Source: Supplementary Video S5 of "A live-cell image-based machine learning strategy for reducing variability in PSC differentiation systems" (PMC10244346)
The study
The authors differentiate human pluripotent stem cells into cardiomyocytes in culture, starting with the Wnt activator CHIR99021, and use bright-field imaging and machine learning to follow the process. They also screen small molecules added during the CHIR step; one is BI-1347, a CDK8 inhibitor.

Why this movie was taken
It is part of the functional examination of cardiomyocytes derived from human induced pluripotent stem cells (iPSCs) with (left, "+ BI-1347") or without (right, "- BI-1347") the compound. In the matching figure, BI-1347 was present only in the first 48 h of differentiation (0.5 µM given for related assays), not as an acute treatment during filming. Green is most likely fluo-4, a calcium dye that brightens when intracellular calcium rises (confocal, 40x oil lens). The printed clock runs from 0.0 to 29.9 s over 300 frames, about 0.1 s per frame. Scale bars 20 µm. The supplied caption gives only the video number; the iPSC line and the culture day are not stated for this movie.

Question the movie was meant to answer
How does intracellular calcium behave over time in cardiomyocytes derived with or without BI-1347, and do the two groups look alike or different?

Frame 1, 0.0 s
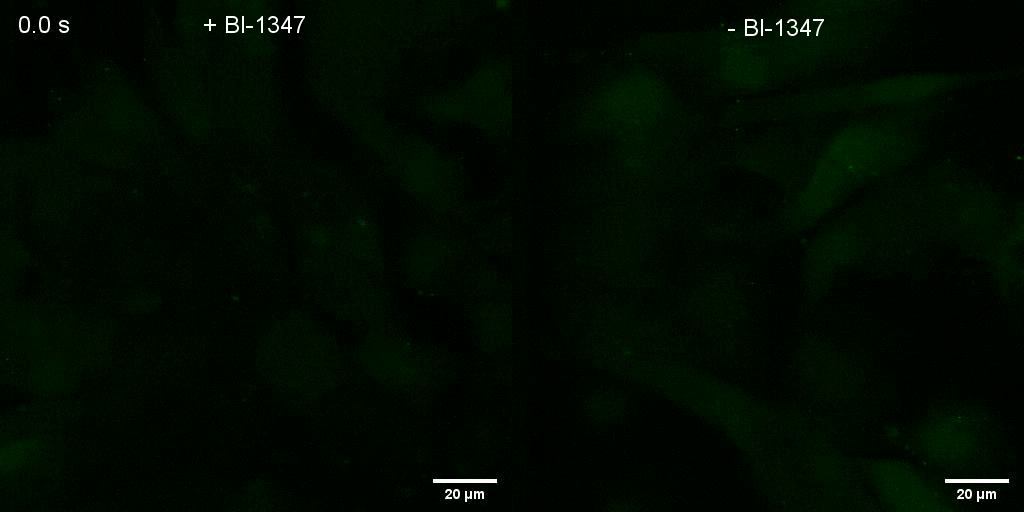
Both cultures are at low cytosolic calcium in this first frame, as expected for cardiomyocytes between beats. The cells are iPSC-derived, lying in a packed layer, and the dye, most likely fluo-4, shows only faint cell bodies, some broad and some spindle-shaped, separated by darker gaps. In cardiomyocytes generally, an action potential opens L-type calcium channels, and the calcium that enters triggers more release from the sarcoplasmic reticulum through ryanodine receptors. The rise activates the myofilaments; SERCA and the sodium-calcium exchanger then clear it, and the cell relaxes. iPSC-derived cells are usually immature, rely more on calcium entry, and often beat spontaneously, with gap junctions passing excitation between neighbours.

The comparison tests a lasting effect of differentiation history. BI-1347 inhibited CDK8, a Mediator-associated kinase that tunes transcription, only during the early CHIR step, so any difference now would reflect the kind of cells produced, not the drug acting on calcium handling.

A few cells in the untreated group look slightly brighter, but dye loading, cell thickness and focal plane could explain that as easily as higher resting calcium. One frame cannot separate diastole from quiescence; a synchronous rise and decay would show that the cells are excitable and coupled.

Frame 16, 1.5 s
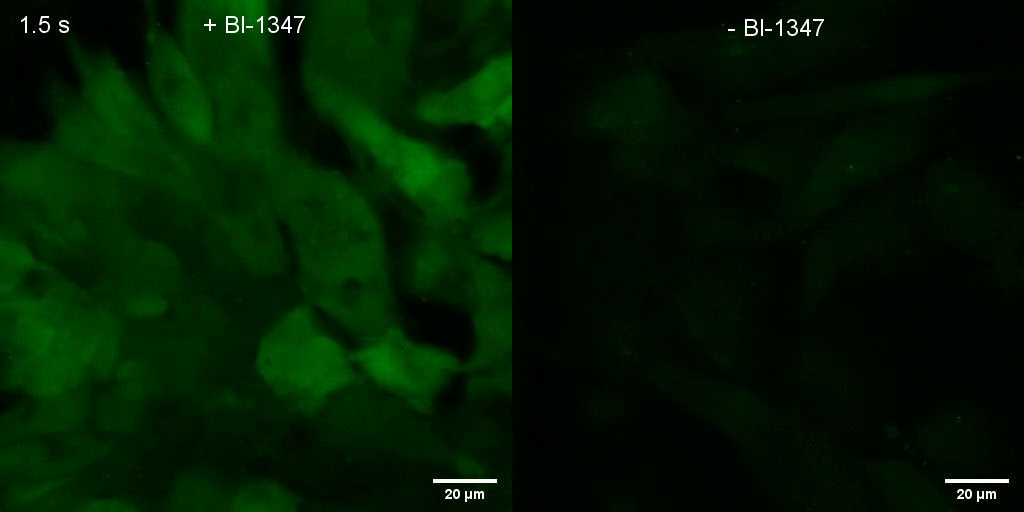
The BI-1347-derived cardiomyocytes fire a shared calcium transient. At 0.9 s only the lower edge of the field is lit, and by 1.0 s nearly every cell is. The level boundary between lit and dark cells is most simply the top-to-bottom confocal scan meeting the upstroke partway through a frame, so the whole field probably fires within about 0.1 s. Calcium diffusing from cell to cell would be too slow for this. An action potential spreading through gap junctions, triggering calcium entry and probably sarcoplasmic reticulum release in each cell, fits better.

Two small events come first. Part of one cell at the left edge lights at 0.8 s, and a spot inside an upper cell joins it at 0.9 s, while their neighbours stay dark. Because neither spreads into the next cell, these are probably local sarcoplasmic reticulum releases rather than the entry point of the beat.

Several nuclei are dark at 1.0 s and have wholly or partly filled by 1.5 s, consistent with calcium reaching the nucleoplasm after the cytosol. The brightest cells have begun to dim by 1.5 s, so clearance is slower than the upstroke.

The untreated cells do not fire here; they fade until about 0.6 s and then hold steady. Their initial brightness may partly be the tail of an earlier transient. They may simply be between beats.

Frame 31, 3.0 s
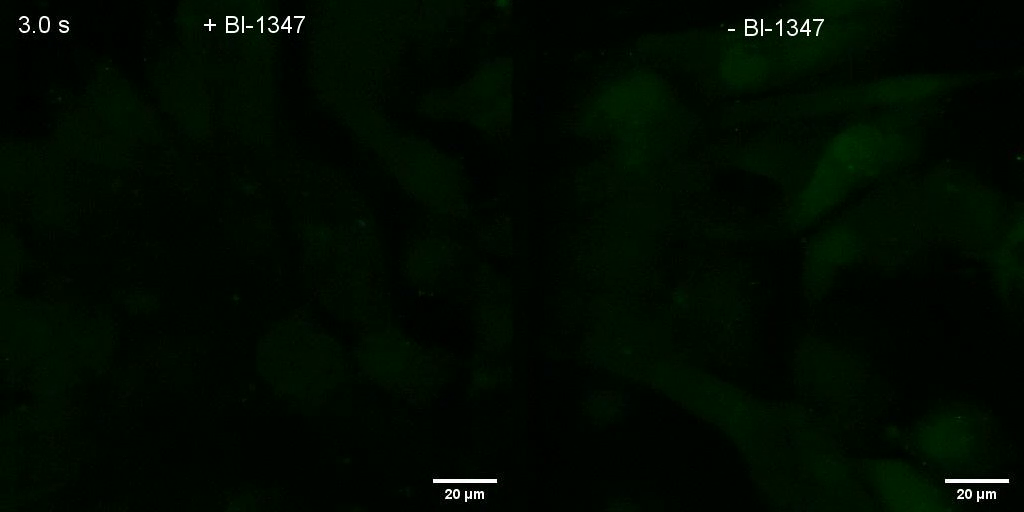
The untreated cardiomyocytes now fire their own calcium transient, so their silence was the gap between beats. They are near rest at 1.7 s and lit through most of the field at 1.8 s. The cells at the upper edge are still dim at 1.8 s and bright by 1.9 s, but a top-to-bottom scan records them earlier in the upstroke, so their lag need not mean late excitation. Just before this, a rounded cell near the upper edge flickers locally, probably sarcoplasmic reticulum release. By 3.0 s most of the calcium is cleared, probably by SERCA and sodium-calcium exchange.

Several nuclei are darker than their cytosol at 1.8 s, fill by about 2.2 s, and outlast it at 2.5 s as rounded bright spots. SERCA on the nuclear envelope mainly faces the cytosol, so nuclear calcium must leave before it can be pumped away (PMC6466844).

The two transients differ in shape. The BI-1347-derived cells creep up to a peak about 0.4 s after the upstroke and stay above half height for about 0.9 s; the untreated cells peak within about 0.2 s and last about 0.6 s. Both then fall with a similar time constant, 0.35 to 0.4 s. Longer release or calcium entry, perhaps under a longer action potential, therefore fits better than slower removal, though two fields cannot tie this to the compound.

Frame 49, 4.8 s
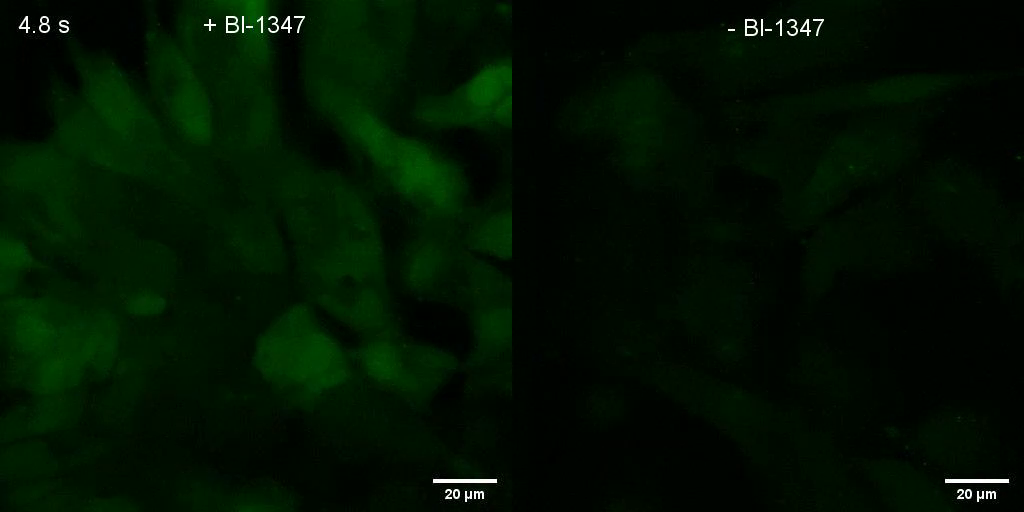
The BI-1347-derived cells fire a second field-wide calcium transient 3.0 s after the first, so they beat repeatedly, probably spontaneously. They are lit throughout by 4.0 s, peak near 4.4 s and are clearly dimmer by 4.8 s. At 3.9 s the lower cells are lit and the rest dark, again the scan catching the upstroke partway down the field.

Between the beats, individual cells release calcium on their own. Part of a cell beside the dark gap flashes at 3.2 s and again at 3.9 s. The tip of the upper spindle-shaped cell lights at 3.6 to 3.7 s and fades. A cell at the lower left lights at its end by 3.6 s, and the signal travels along it at tens of micrometres per second until 3.8 s, as a calcium wave would. These signals stay within single cells, so they are probably sarcoplasmic reticulum release through ryanodine receptors below the level that fires the field. Spontaneous calcium sparks, often repeating at one site, are known in iPSC-derived cardiomyocytes (PMC3567046). The left-edge patch before the first beat fits the same reading.

The untreated cells do not fire again, about 3 s after their own upstroke, although their rounded upper cell flickers locally at 4.5 to 4.8 s. Their interval is probably slightly longer, but one beat cannot establish a rate difference.

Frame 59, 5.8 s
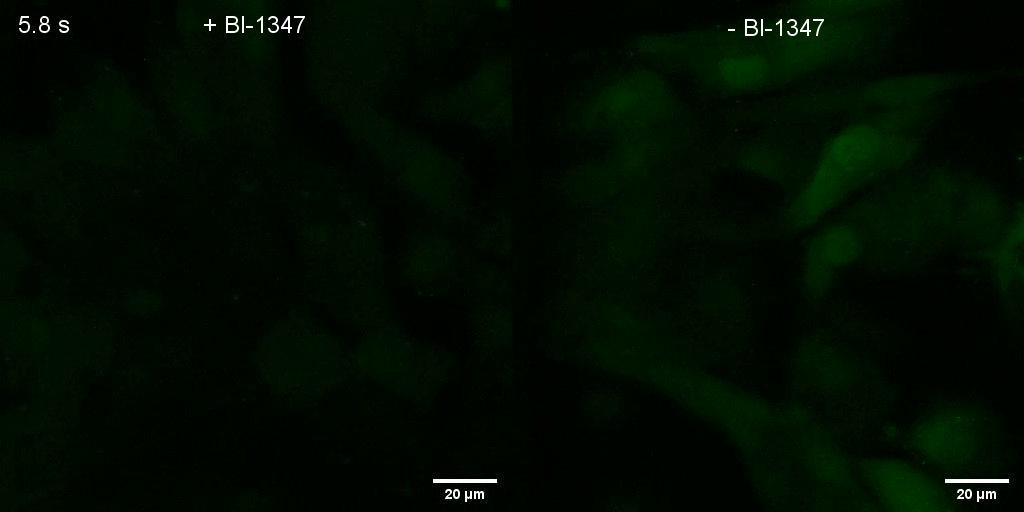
The untreated cardiomyocytes fire a second shared calcium transient, so both groups beat repeatedly and probably spontaneously. Nearly the whole untreated field goes from near baseline at 4.8 s to lit by 5.0 s, again too fast for calcium diffusing between cells and consistent with electrical coupling. Its two upstrokes lie about 3.2 s apart, against 3.0 s in the BI-1347-derived cells, so its interval is slightly longer over this one cycle.

Clearance differs among untreated cells that fired together. The broad, flat cells have faded markedly by 5.5 s, while the narrow cell beside the dark gap and its neighbour stay bright until about 5.6 s. Measured against each cell's own peak the difference remains, so thickness or dye load that merely scaled brightness would not explain it. Different SERCA or exchanger activity could, as could a larger nuclear share. Nuclei again fill late and outlast the cytosol.

The BI-1347-derived cells return near baseline by about 5.6 s, completing a decay much like their first. The second transient in each field reaches only about 92 to 93% of the first, which bleaching or a smaller calcium release could explain.

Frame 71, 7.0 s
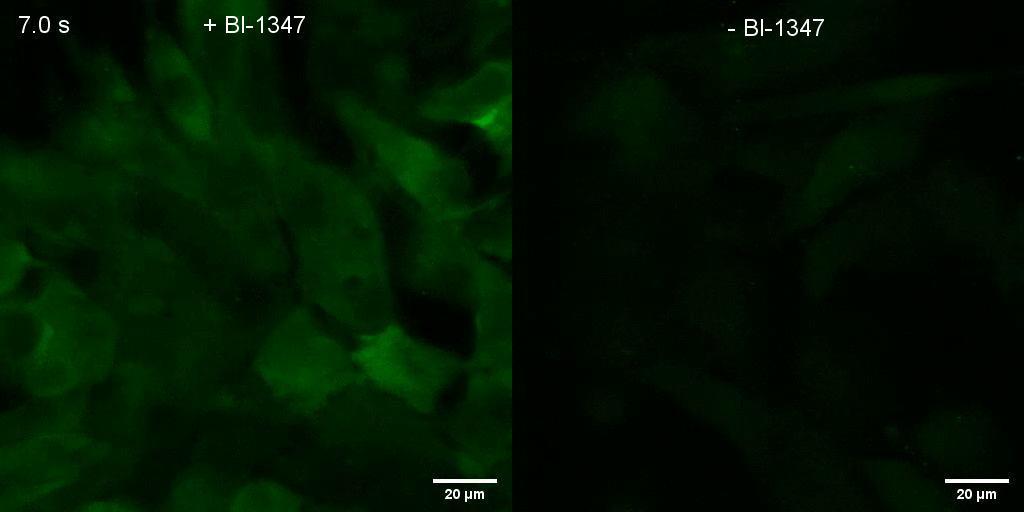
The BI-1347-derived cardiomyocytes fire a third shared calcium transient, going from near baseline at 6.8 s to lit across the field by 7.0 s. Their three upstrokes are 3.0 s apart, a steady rhythm that suits spontaneous pacemaking with electrical coupling, although outside pacing cannot be excluded from the movie. Calcium has reached the cytosol first again: the large cell near the left edge and a spindle-shaped cell near the top still have darker nuclei.

Local releases come before this beat too. The lower-left cell carries another wave along its length from 6.3 to 6.7 s, the tip of the upper spindle-shaped cell lights at 6.5 to 6.6 s, and a rounded cell above the dark gap flashes at 6.7 s. Two of these are repeat sites, so those cells probably reload and release early. Each signal stays in its own cell, so none can be named the trigger of the field-wide beat.

The untreated cells do not fire. The faint glow in their narrow and spindle-shaped cells, about 2 s after their upstroke, is already at its level before a beat. It therefore reports resting dye fluorescence, from loading or cell thickness, rather than calcium still being cleared.

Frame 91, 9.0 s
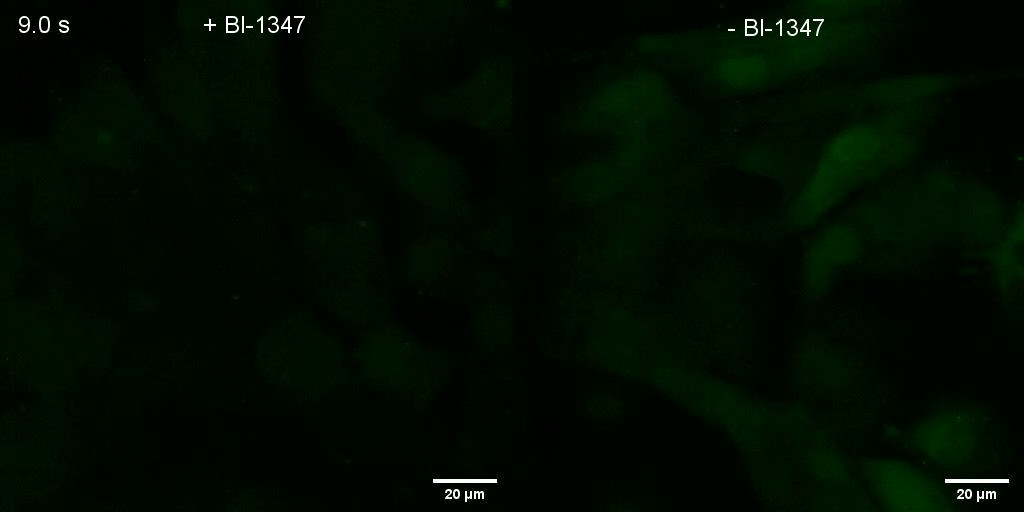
The untreated cardiomyocytes fire their third shared calcium transient, going from near baseline at 8.0 s to bright across the field by 8.2 s. At 8.3 s one cell beside the dark gap still has a nucleus darker than its cytosol. By 9.0 s the broad cells have largely cleared, while the narrow cells and some rounded nuclei still glow. The same cells lag on successive beats, even measured against their own peaks, so this is a stable property of those cells, whether of calcium removal, dye buffering or nuclear share.

The BI-1347-derived cells peak near 7.4 s and are close to baseline by 8.7 s. They also clear unevenly, with the large flat cell fading ahead of its compact and spindle-shaped neighbours, so this variation is not confined to one group. Their transient again stays above half height for about 0.9 s, against 0.6 s in the untreated field, so the difference in duration is not a single-beat accident.

Across three beats, the mean interval is about 3.15 s in the untreated field and 3.0 s in the BI-1347 field. The untreated rhythm is slightly slower here, but two fields cannot tie that to the compound.

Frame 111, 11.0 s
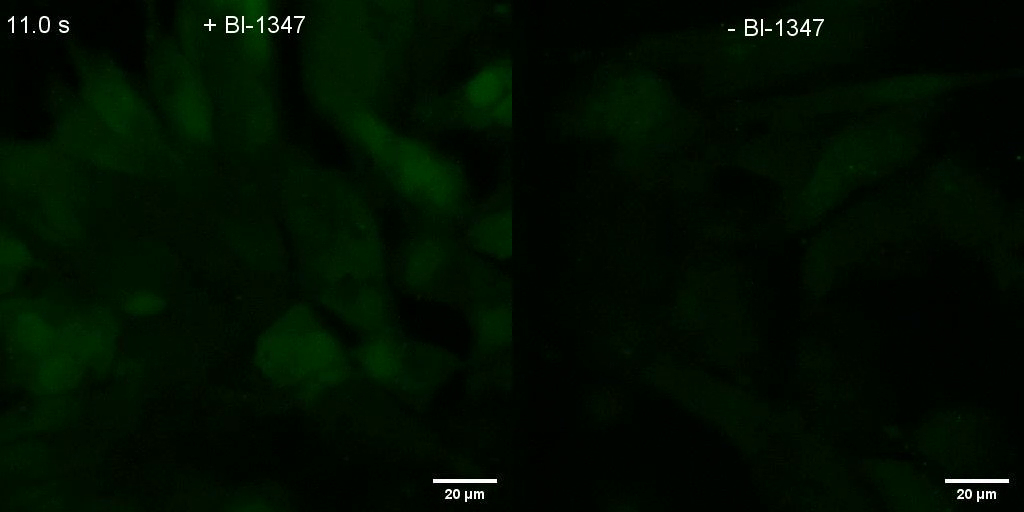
The BI-1347-derived cardiomyocytes fire a fourth shared calcium transient, from near baseline at 9.7 s to lit across the field by 10.0 s. Their mean interval stays at 3.0 s, so the pacing mechanism is steady.

The left-edge cell begins early again. It brightens from 9.6 s, grows through 9.9 s and merges into the beat, while the tip of the upper spindle-shaped cell lights at 9.8 to 9.9 s and the cells between them stay dark. Two separate cells rising at once, without recruiting their neighbours, fits local sarcoplasmic reticulum release in late diastole better than a wavefront entering at one point. In sinoatrial node cells such late-diastolic releases drive inward exchanger current and hasten the next action potential (PMC6121616); whether they do so here cannot be told.

Nuclei in the upper spindle-shaped cell and the left-edge cell start darker than their cytosol and later fill. Two small dark spots in the large central cell stay dark through 10.7 s, so they are probably vacuoles or other dye-excluding compartments. By 11.0 s that broad cell has faded, while its compact neighbour and the spindle-shaped cells still glow, repeating the uneven clearance.

The untreated cells do not fire, 2.7 to 3.0 s after their last upstroke, which still fits their slightly longer interval.

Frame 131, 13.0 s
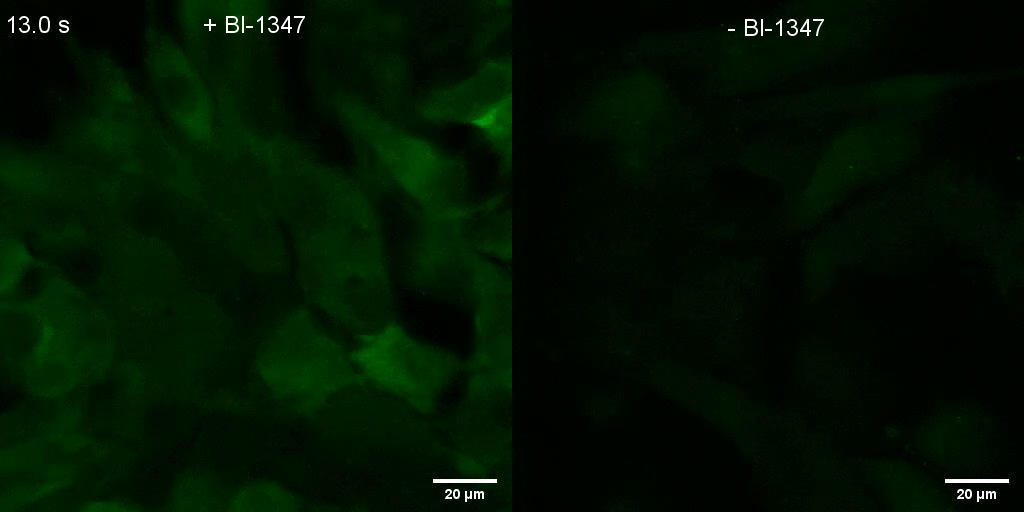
Both groups complete another cycle, so calcium rises and falls repeatedly in each. The untreated cardiomyocytes fire their fourth shared transient, going from near baseline at 11.0 s to lit throughout by 11.3 s. The broad cells have mostly cleared by 12.0 s, while the narrow cells beside the dark gap fade later. A nucleus there is darker than its cytosol at 11.3 s, then becomes a rounded bright spot by 11.7 s, again consistent with calcium passing through nuclear pores after the cytosolic rise.

The BI-1347-derived cells clear to baseline, then fire a fifth transient between 12.8 and 13.0 s. Their cytosol is bright while nuclei in the upper spindle-shaped cell and a lower-left cell remain dark, placing this frame early in the beat. The left-edge patch and the tip of the upper spindle-shaped cell both light at about 12.0 to 12.1 s and die away without a beat. The left-edge patch lights again at 12.9 s, just ahead of the field. A local release that can fail to fire the field is better read as subthreshold sarcoplasmic reticulum release than as the pacemaker site.

Mean intervals are now about 3.0 s with BI-1347 and 3.16 s without. The untreated field beats slightly more slowly, a difference small enough to be ordinary culture variation.

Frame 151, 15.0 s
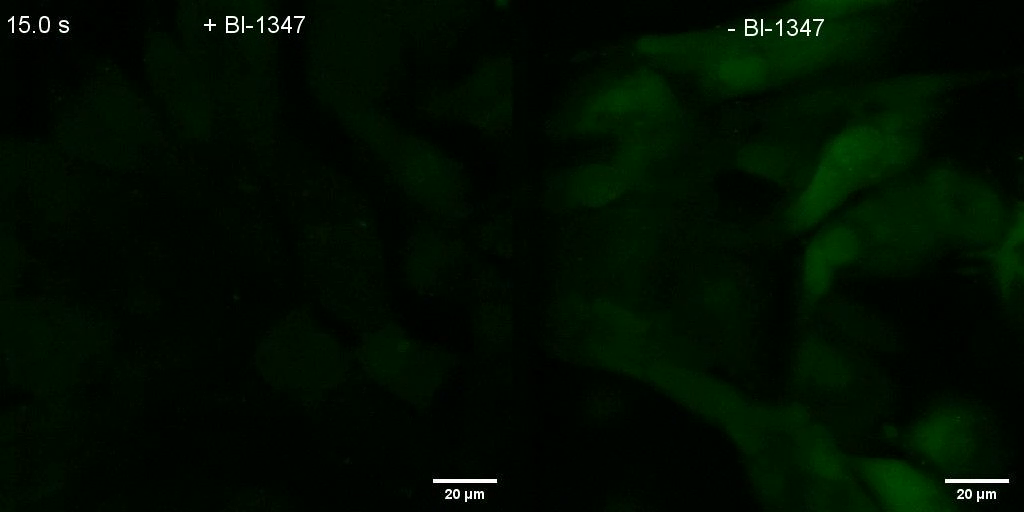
The untreated cardiomyocytes fire a fifth shared calcium transient between 14.3 and 14.7 s. One rounded nucleus still lags its cytosol at 14.7 s and has evened out by 15.0 s, as in earlier beats. Several untreated cells look faintly brighter at 14.3 s than at 13.7 s. Pacemaking cells can show such a slow diastolic calcium rise, but this change is near the noise.

The BI-1347-derived cells peak near 13.3 s and are close to baseline by 14.7 s. Two neighbours beside the dark gap are informative: the angular cell is brighter than its compact neighbour at 13.3 s, yet clearly dimmer by 14.0 s. Simple scaling by dye load or thickness cannot reverse that order, so the angular cell probably clears calcium faster through SERCA or exchanger, although contraction shifting it out of focus or dye buffering could contribute.

The untreated mean interval holds at 3.1 to 3.3 s, so both rhythms remain steady and similar.

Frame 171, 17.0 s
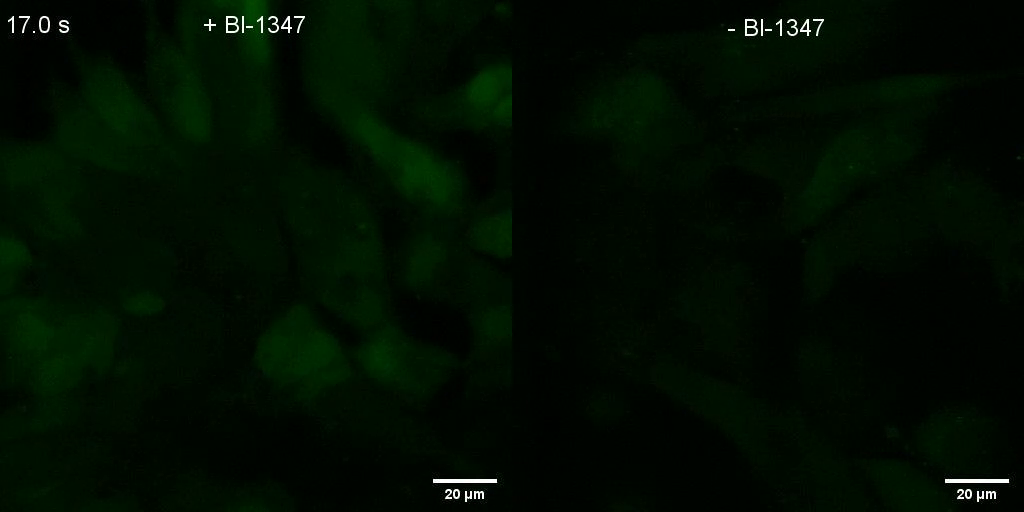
The BI-1347-derived cardiomyocytes fire a sixth shared calcium transient, from near baseline at 15.8 s to lit across the field at 16.0 s and largely cleared by 17.0 s. Their mean interval is 3.0 s, so the rhythm shows no drift over six beats. The height of the transient does drift: the rise above rest is now about 69% of the first, although resting signal and duration have hardly changed. Bleaching of the dye is likely, but it should also lower the resting dye signal, so a real shrinking of the calcium transient or a rise in resting calcium cannot be excluded.

The left-edge patch stays dark before this beat, while a spot in an upper cell flashes at 15.9 s, at the site active before the first beat. Local release thus moves between cells from beat to beat, which argues against one fixed entry point.

The angular cell again starts brighter than its compact neighbour, matches it by about 16.7 s and is dimmer at 17.0 s. This repeat supports a real difference in decay, though contraction or a different share of slow nuclear signal could still contribute. Near the upper edge of the dark gap's side, a thin bright margin fades while rounded spots persist, probably nuclei outlasting cytosol.

The untreated cells return near baseline by about 16.0 s and stay quiet, 2.3 to 2.7 s after their last upstroke, still within their usual interval.

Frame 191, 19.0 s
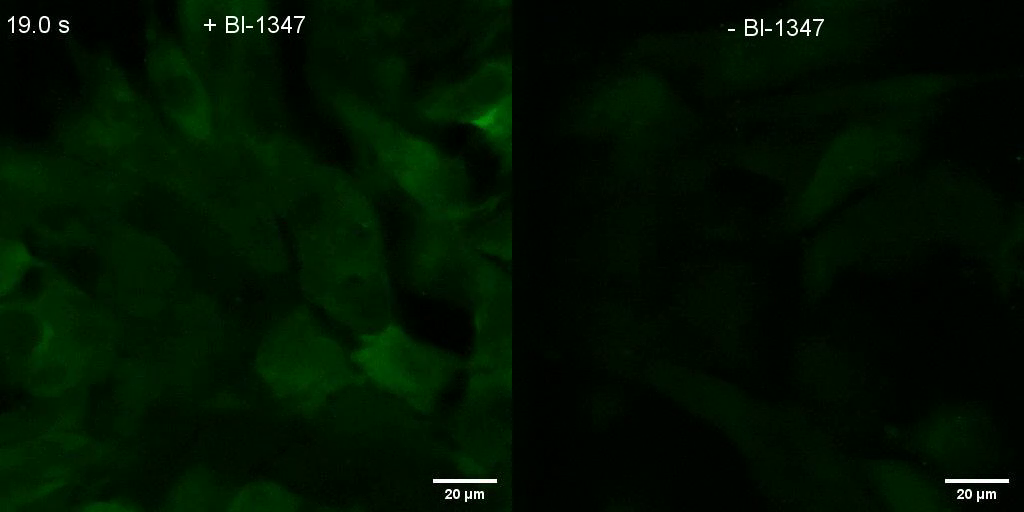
The untreated cardiomyocytes fire a sixth shared calcium transient between 17.3 and 17.7 s, and the BI-1347-derived cells begin their seventh between 18.7 and 19.0 s. No slow brightening shows in the untreated cells at 17.3 s, so the possible diastolic rise I noted before their fifth beat gains no support. Their broad cells have faded by 18.3 s, while a rounded body beside the dark gap, faint at 17.7 s, is clearer at 18.0 s and lingers, probably a nucleus.

In the BI-1347 field, several nuclei are still darker than their cytosol, and the angular cell again outshines its compact neighbour. The compact cell looks evenly dim, so it may be mostly nucleus in this focal plane, filling and emptying late. That weakens my preference for faster SERCA or exchanger activity in the angular cell.

Mean intervals narrow to about 2.95 to 3.03 s with BI-1347 and 3.1 to 3.24 s without, a small but consistent difference between these two fields.

